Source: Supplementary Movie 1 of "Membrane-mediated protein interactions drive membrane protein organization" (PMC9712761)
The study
The authors use high-speed atomic force microscopy (HS-AFM) to watch single, unlabelled membrane proteins in lipid bilayers of controlled thickness. The protein is Aquaporin-Z (AqpZ), a tetrameric water channel from Escherichia coli, here the W14A mutant, purified and reconstituted with very little lipid into densely packed two-dimensional arrays.

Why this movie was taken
It shows the basic experimental design. Array patches are adsorbed sparsely on flat mica in buffer at room temperature. Vesicles of DOPC (C18 lipid) are added to the fluid chamber at about 44-47 s while imaging continues. There is one panel and no fluorescence: colour shows height, from dark (low) to bright (high). Labels in the first frame mark 'AqpZ array', 'bilayer' and 'bare mica area'. The image area shifts within a black canvas, probably from drift alignment; black outside the image is not sample. About 1 frame/s and 0.5 nm/pixel; the printed clock runs from 0 to 504 s. Scale bar 50 nm.

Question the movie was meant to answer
What happens to the arrays and to the surface around them over time once lipid is supplied?

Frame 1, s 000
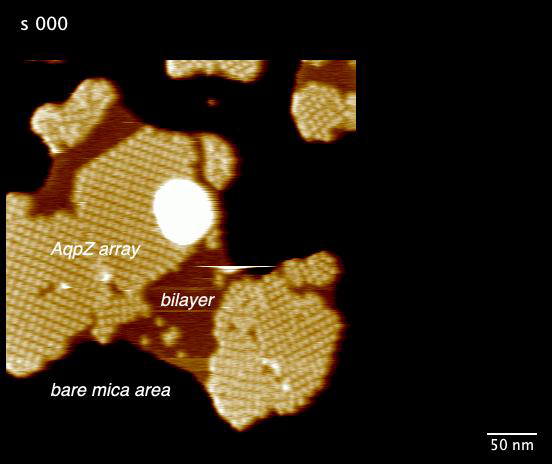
AqpZ is a water channel of the *E. coli* inner membrane: four subunits form a tetramer, each with its own pore that lets water cross down osmotic gradients. A tetramer normally sits in fluid lipid that seals its hydrophobic flanks and lets it diffuse and meet neighbours. Here lipid is scarce, so the tetramers are packed into arrays, where direct protein contacts and the little lipid between them presumably hold them together. The W14A substitution probably alters the lipid-facing or contact surface. DOPC will soon supply new membrane, testing whether tetramers stay associated once they have room to leave.

At this stage, before lipid is added, the arrays are intact and confined. Regular rows of protrusions run across the large patches, with a few defects, and the neighbouring patches differ in row orientation, so they are separate lattice domains. Smooth, lower bilayer fills only the gaps between patches; many array edges end directly at bare mica, where tetramers have no membrane to enter. A few small particles, probably single tetramers or small clusters, lie in the bilayer pocket between the two largest arrays, so some protein already exists outside the lattice. The tall round body on one array may be an adsorbed vesicle or aggregate; height alone cannot identify it.

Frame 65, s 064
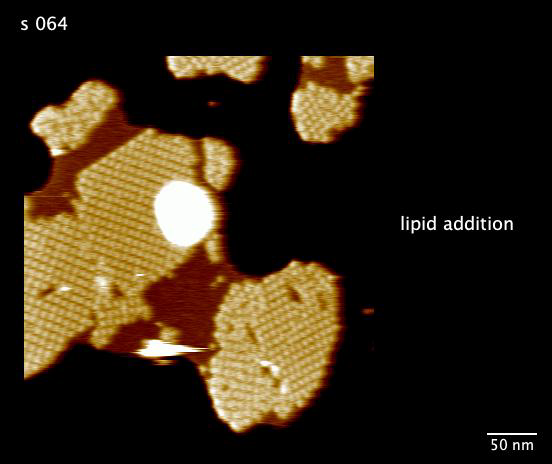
The AqpZ arrays keep their lattice as lipid arrives, but one weakly joined edge rearranges almost at once. Before addition, tetramers barely exchanged: outlines, row directions and even the particles in the bilayer pocket stayed nearly fixed for 47 s. Then, between 47 and 48 s on the clock, the small lobe on the separate array fused with its main body. The bilayer slit between them vanished, the rim became rounder and two vacancies were left inside. Tetramers there probably shifted as a group and repacked, shortening a costly exposed edge. The match with addition is exact, so the injection itself, through flow or a pause in scanning, is as likely a trigger as lipid entering the rim.

Several pocket particles also moved or disappeared in that second, and a thin, low sliver of membrane appeared in a notch on the fused array's far edge. A tall, streaky body now sits where the pocket bilayer meets mica. It is unlikely to be a newly docked DOPC vesicle: a similar body flickered at the pocket's opposite mouth from the first frames, and briefly at this margin at 33 s. It is probably loose material that the tip drags along the bilayer edges. Most mica is still bare, so new membrane has hardly spread.

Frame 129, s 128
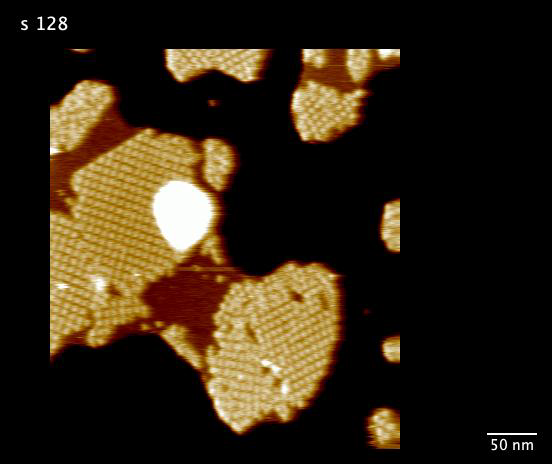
The AqpZ lattices remain stable about 80 s after lipid addition, while the bilayer pocket's outer margin reorganizes. The tall streaky body came and went: it was missing at 78-79 s, returned to the outer margin, flashed at the pocket's opposite mouth at 82 s, then moved along the outer margin toward the fused array at 84-86 s. At 87 s it was gone, and a strip of array height lined the margin where it had passed, and has stayed. The strip grew in its wake, so the body was probably a loose, protein-bearing flap or cluster that was dragged until it settled flat, though a body that left and merely exposed the strip would look similar. Beside it, the bilayer had already retreated, baring mica; lipid was probably redistributed as the edge moved.

A few tetramer-sized particles now sit in the bilayer near array edges and change position, consistent with limited detachment or diffusion. The main array's rim has also partly closed the slit beside its small neighbour, so local repacking continues. The sliver in the fused array's far notch has shrunk rather than grown. Most mica is still bare, so vesicle arrival, rupture or spreading probably still limits the response. The patches at the far side merely entered view as the field shifted.

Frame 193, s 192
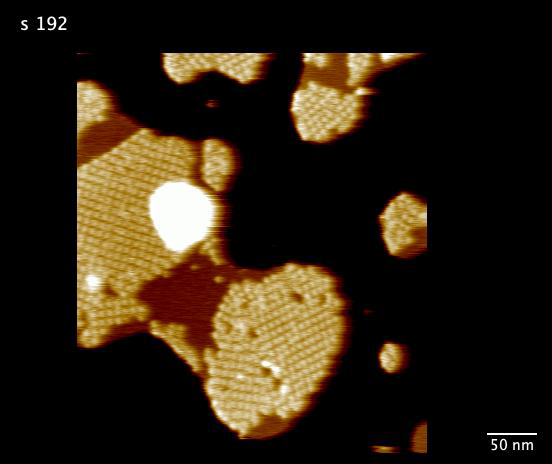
Lipid now begins to build membrane directly against AqpZ array edges, and it does so in a step. Between 173 and 174 s a smooth, lower strip appeared in the notch along the fused array's far edge, where jagged tetramer rows had met bare mica; the earlier sliver there had dwindled away by about 160 s. The strip has persisted since. So sudden an arrival fits a DOPC vesicle or patch rupturing against the array and covering exposed hydrophobic protein flanks, though redistribution of existing lipid remains possible. The tetramers responded within the same second: an elongated vacancy elsewhere in the fused array partly closed and the edge beside the strip changed outline, so added lipid probably eased repacking across the array.

Another strip lines the small array facing it from about 171 s. Both appear taller than the old pocket bilayer, perhaps reflecting different lipid composition. A further bilayer patch at the field corner may have spread in from outside.

Adsorption does not immobilize every array: one small patch, already jittering during scans, had moved mostly out of view by 155 s while its neighbours stayed put, perhaps nudged by the tip. The large lattices hold. Few separate particles occupy the pocket, and none are resolved in the new strips, so lipid contact has not yet triggered widespread release.

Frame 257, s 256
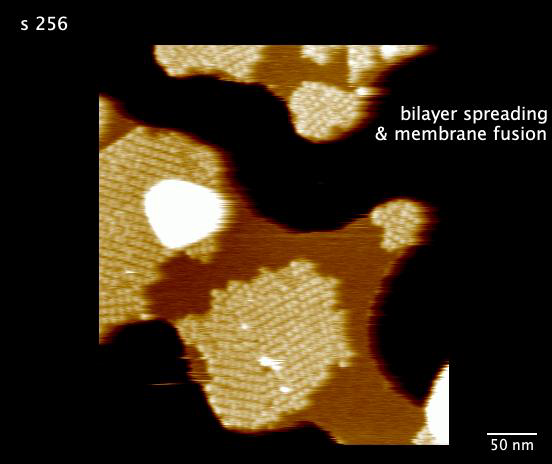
New membrane now spreads in rapid steps and joins once-isolated arrays, turning them into protein domains within a shared bilayer. Little spread until about 224 s. A front then advanced between the fused and main arrays from about 237 s; the corner bilayer bridged to the fused array between 241 and 242 s; and the sheet reached the distant small array between 247 and 248 s. Each link formed within about a second, as expected if patches fuse edge to edge or a vesicle ruptures into the gap. The resulting smooth, concave margins fit line tension acting against adhesion to mica. A tall body came into view beside the corner bilayer from about 216 s, partly because the field shifted. It could be a DOPC vesicle or an aggregate on an array, and nothing shows it feeding the sheet.

The protein patches fuse too: by 235 s the smallest island had vanished and a matching protrusion appeared on the fused array, and the main array absorbed its neighbour. Most of the fused array's vacancies then closed, so tetramers repacked. Its edge is now stepped by tetramers yet intact, suggesting that contacts outlast lipid's arrival. Free protein is scarce: a few particles sit where the new front joins the pocket, and a protein-height cluster moved within the corner bilayer at 242-243 s. Faster single tetramers could escape detection.

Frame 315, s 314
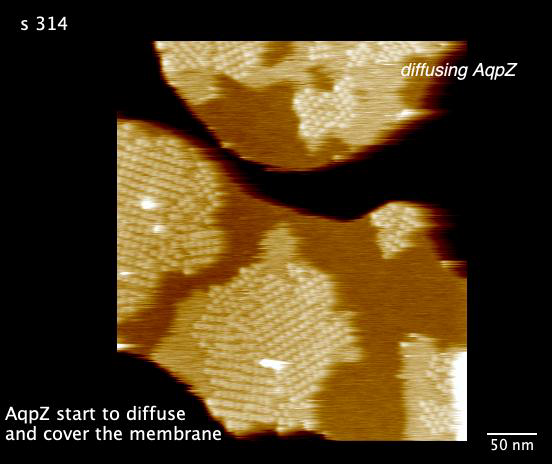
AqpZ now appears as a mobile, unordered phase beside its lattices. In the membrane beyond the mica channel, a streaky area of array height arrives between about 273 and 275 s and wraps an island that keeps its rows. On the fused array, a similar fringe starts on the pocket flank at about 299 s and by 314 s has spread over former pocket bilayer. Tetramers there probably move between successive scan lines. The projecting strip on that flank loses its rows, so some protein comes from dissolving edges, but the fringe covers more than the lattice loses; protein probably also enters from outside the field. A small cluster drifts in open bilayer near the array's tip at about 303-311 s, and a streaky tongue then joins it to the array. The fringes border open bilayer sharply, so attraction probably persists although the protein is fluid. My earlier view that contacts outlast lipid's arrival now holds for the lattice cores.

Membrane growth came first: the mica bay beyond the fused array was mostly covered by 266 s, and the upper membrane later advanced until only a narrow channel remained. The tall body on the main array shrank over the same period, to about half its area by 268 s, a sixth at 269 s and nothing by 273 s. Such progressive emptying fits a vesicle releasing lipid better than detachment. Tetramers lie where it sat, some in poorly ordered patches between lattice domains.

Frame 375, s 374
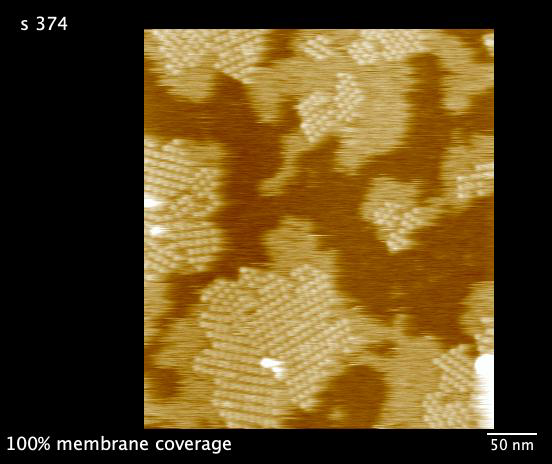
The last bilayer edges now close, leaving AqpZ in one continuous membrane. The two membranes facing the mica channel met at 327 s and were joined across most of it a second later, after a slow approach; this is expected once bilayer rims touch and the exposed edge can be eliminated. The remaining mica gaps then filled, the last between 363 and 365 s, so lipid now covers this field.

AqpZ redistributes without dispersing evenly. Fringes from the main and fused arrays met across the pocket at about 316 s, and the main array's pocket-side rows there became streaky by about 320 s, another sign of melting at a lipid-facing edge. Crowded mobile zones then changed outline within about 10 s: one bridged the fused and corner arrays by 354 s, another wrapped the small distant island and linked it to a neighbouring lattice by 374 s. They behave like a two-dimensional liquid, with tetramers probably moving while weak or membrane-mediated attraction keeps them together. Their borders are still sharp about 10 s after the last gap closed. Lattice cores also persist beside protein-poor bilayer, so full coverage by itself dissolves neither, at least not yet.

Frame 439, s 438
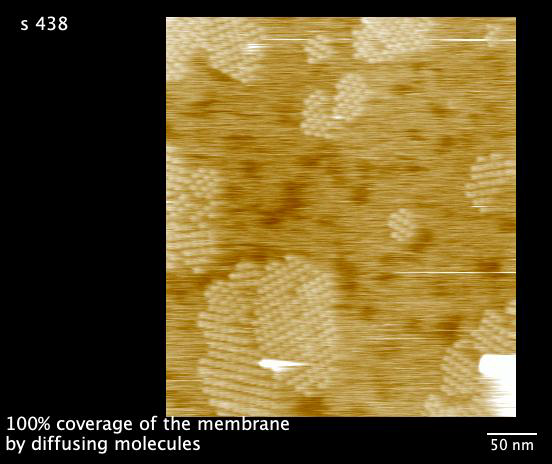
AqpZ tetramers now spread through the continuous membrane as a mobile population around surviving lattices. The change starts some 10-15 s after coverage is complete: at 376-378 s crowded zones still have recognizable borders, and by about 385 s they have broken up and streaky, near-protein height invades the open bilayer. Low bilayer falls from about two fifths of the imaged area at 370 s to a fifth at 385 s and about an eighth at 395 s. Filling then slows, and by 417-438 s only small, shifting low patches remain, under a tenth of the area. Tetramers probably diffuse faster than the scan can resolve, so this height reports frequent passage rather than close packing. Protein released outside the field probably contributed, because the local arrays lost little by comparison. Sealing the last bilayer edges may have opened paths for it or relaxed membrane tension, but the delay means closure was not an immediate trigger.

Lattice loss is selective. The fused array's pointed flank is trimmed, and the small distant island shrinks to a few rows by about 395 s, then stays as a compact cluster. Detachment and reattachment may now be approaching balance as the surrounding protein becomes denser. My earlier liquid-like picture needs revision: attraction did not keep the mobile zones together as the membrane filled.

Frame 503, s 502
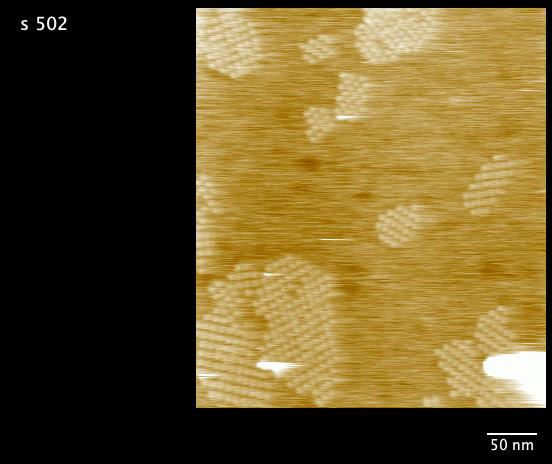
AqpZ now exchanges between lattice and mobile pool in both directions. The clearest sign is the small distant island: it is already growing by 445 s, has a ragged, partly streaky flank by about 459 s, then becomes a compact, ordered patch with a little over twice its 435 s area by 502 s. Tetramers from the crowded membrane probably dock at its edge and stay longest where they contact several neighbours.

Loss continues elsewhere. The neighbouring array tapers, and one lobe of the paired small cluster shrinks, weakening their junction. In the fused array, a vacancy on the boundary between two differently oriented domains widens into a cleft by about 479 s. Scattered tetramers sit in it at 493 s and it is still open at 502 s, so it fluctuates; mismatched rows there probably bind less strongly. The lattices fade near 470 and 489 s because of poorer tip tracking, since order reappears within seconds each time.

The remaining low patches mostly fill, so diffusing protein now passes over nearly all of the bilayer. Lattices and mobile tetramers thus coexist, consistent with modest contact energy opposing the entropy of dispersal, though equilibrium is unproven.

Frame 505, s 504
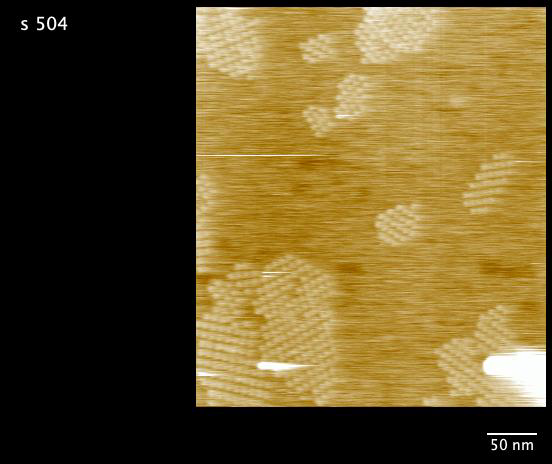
AqpZ's lattice outlines stay essentially unchanged over these two seconds, while the membrane around them keeps fluctuating. The regrown island keeps its rows and shape in every frame, so most of its tetramers stay docked for at least a second or two. In the surrounding membrane, which remains streaky, the few low patches blur, shift or widen from one second to the next. These are probably brief dips in local tetramer density. Any gain or loss at lattice edges is limited to about a tetramer's width, too little to separate from scan noise, so the slower exchange seen earlier cannot be tested here.

The movie ends with lattice islands and a mobile AqpZ pool sharing one continuous bilayer where bare mica once isolated the arrays. DOPC therefore gave tetramers somewhere to go without abolishing their association. Whether this is a true balance of docking and release, or slow dissolution with local regrowth, would need longer recording and counts of tetramers at the edges.

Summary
AqpZ tetramers, held together by protein contacts and little lipid, began as ordered arrays isolated on mica, with bilayer only in the gaps. As DOPC was added, one weakly joined lobe fused with its array between 47 and 48 s; the lattices otherwise held. New membrane lined array edges from about 171-174 s, then from about 224 s spread in sudden steps that joined the arrays. A tall body on the main array emptied between about 257 and 273 s, probably a vesicle releasing lipid. The last mica gap in view closed between 363 and 365 s.

From about 275 s, well before full coverage, streaky, lattice-free protein appeared beyond the mica channel, and from about 299 s a similar fringe grew outward from the fused array while projecting edges lost their rows. These zones kept sharp boundaries until some 10 s after closure. By 385 s they had broken up, and near-protein height spread through the bilayer, probably from tetramers moving faster than the scan. By 438 s only small low patches remained. Some lattices shrank while one small island regrew by 502 s. The movie ends with ordered islands inside a crowded, mobile AqpZ membrane.

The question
The movie answers the descriptive question clearly for this field: lipid turned isolated arrays on mica into lattice islands within one continuous bilayer containing mobile AqpZ. Frames 0 and 128 s show ordered arrays beside bare mica; 314 s shows spreading membrane and fluid fringes around lattice cores; 438 and 504 s show complete lipid coverage, streaky protein and surviving lattices. Mobility is inferred from streaks and supported by the authors' on-frame label, since individual tetramers are not tracked. The movie answers only partly where the mobile protein came from, because much probably entered from outside the field, and whether the end state is equilibrium; the authors' caption to a later recording (Supplementary Movie 3) reports local growth and contraction without overall change in array size, which this movie is too short to show. One lipid and one mutant cannot show how membrane thickness or W14A affects association.

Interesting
First, crowded mobile zones kept sharp borders through membrane closure at 363-365 s and for about 10 s afterwards, then dispersed by about 385 s. The delay argues against closure as an immediate trigger; slow arrival of protein from outside the field, or a gradual release of tension, would fit. The timing is clear, the cause uncertain; leaving a mica gap open while varying lipid supply, and imaging a wider field, would test it.

Second, the small distant island shrank to a few rows by 395 s, then more than doubled in area between 435 and 502 s (compare 438 and 504 s). Net growth is fairly certain; docking from the mobile pool is likely. Longer, faster recordings at several protein densities, counting edge gains and losses, could test for balance.

Third, a cleft widened between differently oriented domains of the fused array after 438 s, was partly occupied by tetramers at 493 s and was open at 502 s. Mismatched contacts may be weak points where lipid enters. Opening is likely, the mechanism a guess, and tip force could contribute. Comparing loss at boundaries and lattice interiors at different imaging forces would test this.

